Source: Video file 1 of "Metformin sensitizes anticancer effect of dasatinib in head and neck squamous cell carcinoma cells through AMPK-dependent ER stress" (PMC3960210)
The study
The authors work with human head and neck squamous cell carcinoma cell lines and examine how the kinase inhibitor dasatinib, cell stress and energy signalling relate to the growth factor receptor EGFR. c-cbl is a protein known to take part in EGFR endocytosis and degradation.

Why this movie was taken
To follow EGFR and c-cbl in live cells during drug treatment. HSC3 cells were co-transfected with EGFR-RFP (red, reports EGFR) and c-cbl-GFP (green, reports c-cbl) for 48 hours, then treated and recorded by time-lapse confocal microscopy. The treatment is probably brefeldin-A, used here as an activator of endoplasmic reticulum stress. There is a single panel, a red and green overlay, 512 by 512 pixels, 9 frames of which about 7 are distinct. No clock or scale bar is printed, and the frame interval is not known.

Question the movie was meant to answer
Where are EGFR and c-cbl in the cell during treatment, and does their overlap change over time or not?

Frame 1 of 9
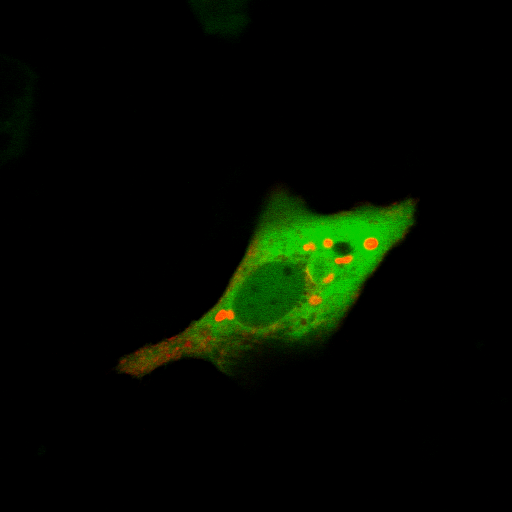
This HSC3 carcinoma cell is making both EGFR-RFP, a transmembrane growth factor receptor, and c-cbl-GFP, a cytosolic ubiquitin ligase. In other work, newly made EGFR passes through the ER and Golgi to the plasma membrane. Once activated, it recruits c-cbl, which ubiquitinates it and directs it through endosomes to lysosomes. The experiment asks whether drug stress brings the two proteins together. If the drug is brefeldin-A, it should block ER-to-Golgi traffic and load the ER with cargo.

At this point the two proteins are largely apart. c-cbl fills the cytosol, is much weaker in the nucleus and is excluded from a vacuole, as expected of a mostly soluble, unrecruited pool. EGFR outlines parts of the cell edge, dots the tapering process and forms a faint mesh through the cytoplasm up to the nucleus, probably in ER. Its brightest pool sits in several large, rounded or paired bodies around the nucleus, probably late endosomes or lysosomes, though overexpressed-protein aggregates are possible. These bodies hold about a fifth of the recorded EGFR signal, and c-cbl is 10 to 35% weaker in every one than in the cytosol just outside it. Most of their volume therefore excludes c-cbl, and cytosol above and below them probably supplies much of what remains. A round compartment beside the nucleus, partly rimmed by EGFR and slightly dimmer in c-cbl than the cytosol around it, could be a nuclear lobe, micronucleus or vacuole. Without a clock, this may or may not be a pre-drug baseline.

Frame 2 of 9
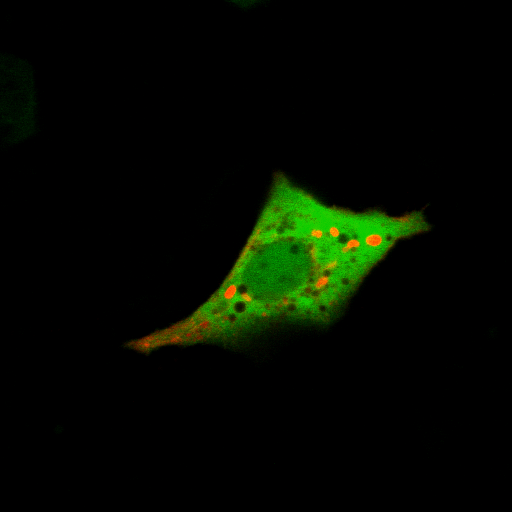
The cell has become more vacuolated while EGFR and c-cbl remain largely in separate places. Many small, round compartments that exclude c-cbl now crowd the cytoplasm around the nucleus, where frame 1 showed one large vacuole and a few small ones. If the drug is brefeldin-A, these could be dilated ER holding cargo that cannot leave. Swollen endosomes, macropinosomes or lipid droplets would also exclude a cytosolic protein, and a shifted focal plane may reveal some of them. A few beside the nucleus carry weak EGFR, so those are probably membrane compartments.

The large EGFR bodies persist, and the pair beside the nucleus has come apart, suggesting separate, mobile organelles rather than one aggregate. c-cbl stays diffuse, with no clear new recruitment to EGFR at the cell edge. The cell's ends have narrowed, so it is still remodelling its shape. The round juxtanuclear compartment no longer stands out in c-cbl, but EGFR still marks two sides of it in the same place, so it has probably moved partly out of the focal plane rather than disappeared. A nuclear lobe therefore remains possible.

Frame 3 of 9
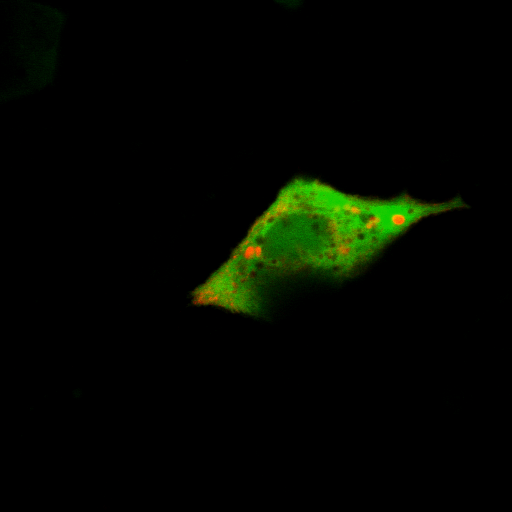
The cell is pulling in its edges while EGFR and c-cbl still occupy mostly different places. The long tail has shortened into a blunt, broader end, and the upper corner has rounded off, while the opposite process has become thinner. This probably reflects actomyosin contraction and loss of adhesion. Neighbouring cells have shifted the same way as this cell's body, so most of its displacement is field drift rather than migration.

EGFR dots are packed into the shortened tail and line the adjoining edge, probably because retraction gathers membrane and vesicles there, although new endocytosis is possible. Two large EGFR bodies beside the nucleus now touch without merging, consistent with mobile organelles. Several others look dimmer and blurred, which a focal shift could explain as well as loss of receptor. c-cbl remains diffuse, and the mixed signal along the edge shows no clear c-cbl enrichment. Vacuoles persist but have not clearly multiplied or grown, so frame 2 does not establish progressive ER swelling.

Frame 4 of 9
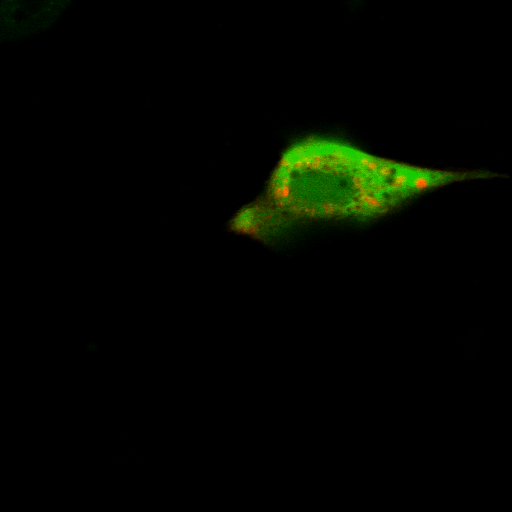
The cell keeps contracting from its tail and is becoming polarised. The tail has shortened to a small knob joined to the body by a thin, c-cbl-poor neck, while the opposite process has drawn out into a longer, finer taper. The cell's area in this plane has fallen by about a fifth since frame 3. Neighbours have again shifted in the same general direction, so little of the displacement need be migration.

Small EGFR bodies now form a more complete ring around a smaller-looking nucleus. Retraction may be crowding endosomes or lysosomes inward, perhaps helped by transport along microtubules, though a different focal plane could also reveal them. The large bodies have not recovered: their bright area is down by about a third again, so the dimming seen in frame 3 continues. Organelles leaving the focal plane would explain this, but fragmentation or receptor loss is not excluded. EGFR still marks the tail knob and parts of the cell edge.

c-cbl is brightest in an organelle-poor crescent on one side of the nucleus, probably thicker cytoplasm, since EGFR is not enriched there. Most EGFR bodies now contain nearly as much c-cbl signal as their surroundings, and the small EGFR spots contain the same amount. That is weaker exclusion, as expected when smaller or blurred organelles are averaged with cytosol, and not recruitment. Vacuoles are not more numerous, so progressive ER swelling gains no support.

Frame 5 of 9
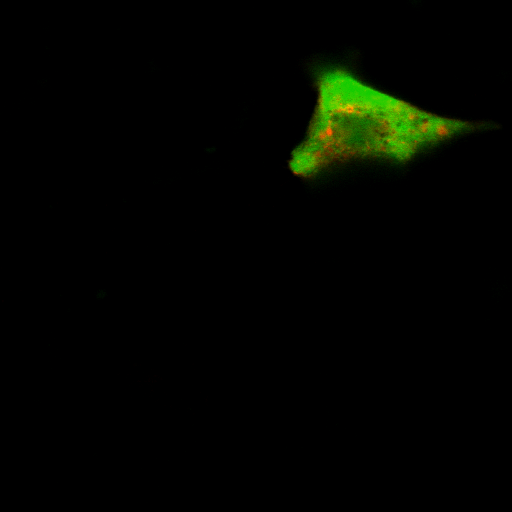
The cell keeps contracting, now from both ends, while pushing cytoplasm into a new corner. The tail knob has drawn in toward the nucleus and its neck has refilled with c-cbl, and the nucleus now lies closer to the tip of the opposite process. Tension between remaining adhesions probably makes the edges beside the knob concave. The process has not kept extending, so frame 4's polarisation was not progressive. Most of the overall displacement again looks like field drift.

The c-cbl-rich crescent has grown into this corner and still contains little EGFR, which favours thick, organelle-poor cytoplasm over recruitment.

EGFR still marks the knob's outer rim and the bodies at one side of the nucleus. Several bodies toward the process look smaller or dimmer, and finer EGFR spots cluster around a less distinct nucleus. Endosomes may be dispersing or dividing, but the blurred nuclear border suggests a changed focal plane. There is still no clear convergence of c-cbl on EGFR.

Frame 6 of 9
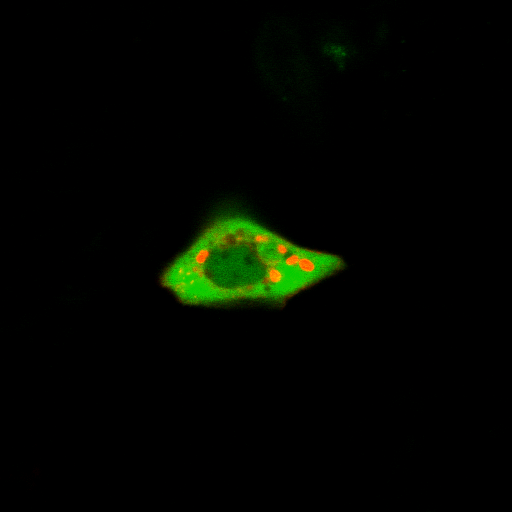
The cell stays contracted, and a refocused, recentred view now shows its interior clearly. It covers nearly the same area in this plane as in frame 5, only half that of frame 1, so it has neither re-spread nor recovered from the drug. The retracted tail is now a blunt end and the long opposite process a short point, so loss of extensions has probably continued. A neighbour that had been leaving the field is back in view together with the cell, as expected if the field was recentred on it.

The section passes cleanly through the nucleus, where c-cbl is low and excluded from spots that are probably nucleoli, and the EGFR haze over the nucleus has almost gone. Large, sharply bounded EGFR bodies are again obvious, probably late endosomes or lysosomes returned to the focal plane rather than newly built. They rise from about 6% to about 27% of the recorded EGFR signal although the total hardly changes. The round compartment beside the nucleus also shows its EGFR rim again. A thin trace of EGFR follows the cell edge.

c-cbl fills the cytosol and remains 10 to 30% weaker in the large EGFR bodies than just outside them. Small EGFR puncta at the blunt end look mixed because they lie in c-cbl-rich cytosol: c-cbl is no stronger at most of them than around them. They are probably endosomes, but c-cbl recruitment is not shown, and the clipped cytosolic signal could hide a modest gain.

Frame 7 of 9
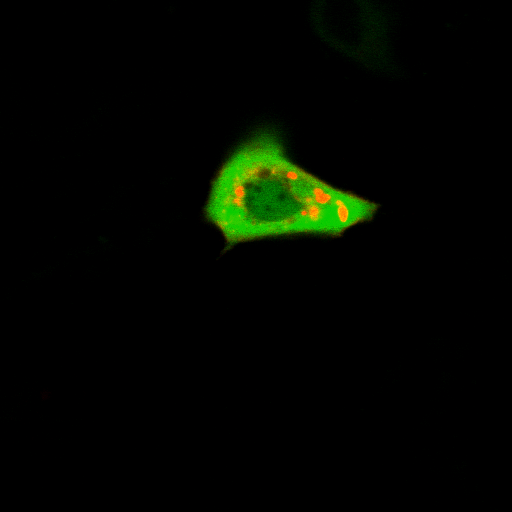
The cell is pulling in its blunt end while its EGFR organelles regroup, and c-cbl remains mostly cytosolic. The blunt end has rounded, leaving a thin strand at one corner, probably a retraction fibre held by a remaining adhesion. The cell's area in this plane is almost unchanged, so this is a change of shape more than a further loss of spread area. A neighbour shifted in the same general direction, so much of the displacement is probably drift.

The touching EGFR bodies in the process have rearranged into a lobed cluster nearer the nucleus and an elongated body with a small attached one. Late endosomes or lysosomes that move, dock and perhaps fuse or divide would explain this better than fixed aggregates. The elongated body carries more mixed signal, but c-cbl is still about 15% weaker in it than in the cytosol around it, so this is not c-cbl gain. A similar number of small EGFR puncta remain at the blunt end, with the brightest somewhat dimmer and more spread out. c-cbl matches its surroundings at most of them, so they show no convergence.

The juxtanuclear compartment persists and vacuoles stay few. The clear nucleus shows that this plane is close to that of frame 6, which makes the organelle movement between these two frames more trustworthy than the earlier dimming and return.

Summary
EGFR is a membrane receptor that travels through secretory and endocytic organelles. In other work, activated EGFR recruits cytosolic c-cbl, whose ubiquitination directs it toward lysosomes. No clock is shown, so times are frame numbers. All nine frames of the file are different.

The cell loses its extensions and rounds up. Its area in the focal plane falls by about half from frame 1 to frame 5, stays level in frames 6 and 7, and ends about 60% below the start in frame 9. In frame 1, c-cbl filled the cytosol, while EGFR marked parts of the edge, tail dots, a faint cytoplasmic mesh and large perinuclear bodies, probably late endosomes or lysosomes. Small compartments excluding c-cbl became more obvious in frame 2 without clear later growth. Through frames 3 to 5 the tail retracted to a knob, EGFR dots gathered there, the large bodies dimmed and smaller ones surrounded the nucleus. A c-cbl-rich crescent grew over the same frames.

Frame 6 is probably a recentred and refocused view, not a replay or recovery: the cell is as small as in frame 5, but the nucleus and large EGFR bodies are sharp again. In frame 7 the blunt end rounded and EGFR bodies regrouped. In frames 8 and 9 the cell became nearly oval, with EGFR bodies gathered into one or two clusters beside the nucleus and a thin EGFR rim at the edge. Much of the displacement was drift.

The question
For this cell, the proteins stay mainly apart. c-cbl stays diffuse in the cytosol and low in the nucleus. EGFR is brightest in perinuclear bodies, but these hold only 6 to 28% of the recorded signal (an underestimate where they saturate); the rest is in the cytoplasmic mesh, small puncta and cell edge. In frames 1, 6 and 7, c-cbl is weaker inside most large EGFR bodies than around them, and at small EGFR puncta it matches its surroundings in every frame (median ratio 0.96 to 1.00). A 20% gain added to the puncta would have been detectable in most frames, less so late, when bright cytosol saturates. Pixel correlation between the proteins rises from about 0 to 0.4 by frame 4, then drops to 0.2 at the refocus, so it does not show lasting convergence. Mixed colour on EGFR bodies therefore mostly reflects cytosolic c-cbl; weak or brief binding is not excluded. By contrast, a study of a histone deacetylase inhibitor with these two tagged proteins in A549 cells reported co-localisation by 30 minutes [PMC4494952]. The paper's other movie shows a different cell that shrinks by only about 15%, also without clear c-cbl enrichment at EGFR puncta. With one main cell per movie, uncertain drug identities and no untreated control, neither the stability nor the rounding can be assigned to treatment.

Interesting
1. The cell rounds up steadily, and its c-cbl signal per area rises as it does. Probably the cytoplasm is thickening, after contraction and loss of adhesion. The rounding is certain; whether it is drug toxicity, light damage or transfection stress is not. Compare untreated and unexposed cells, and add a viability dye and a free cytosolic fluorescent protein.

2. Small compartments excluding c-cbl crowd the cytoplasm in frames 2 and 3. They could be dilated ER, swollen endosomes, macropinosomes or lipid droplets. Their presence is fairly certain; a drug response is not. Image z-stacks with ER and endosome markers, a lipid dye and vehicle controls.

3. Large EGFR bodies separate, touch and change shape (frames 1 to 3, 6 and 7) and gather beside the nucleus by frame 9, suggesting mobile organelles that might fuse or divide. Motion is likely, but fusion is unproven, and their dimming in frames 3 to 5 is probably focus. Use faster volumetric imaging with Rab7 or LAMP1, photobleaching to distinguish aggregates, and untagged EGFR to test for overexpression or tag effects.

4. EGFR collects in the retracting tail in frames 3 and 4, while the c-cbl-rich crescent contains somewhat less EGFR than other cytoplasm. Retraction may gather membrane or trigger endocytosis, and the crescent may simply be thick cytoplasm. Confidence in either cause is low. Compare a membrane dye with free cytosolic protein, label surface EGFR, and inhibit myosin or endocytosis separately.

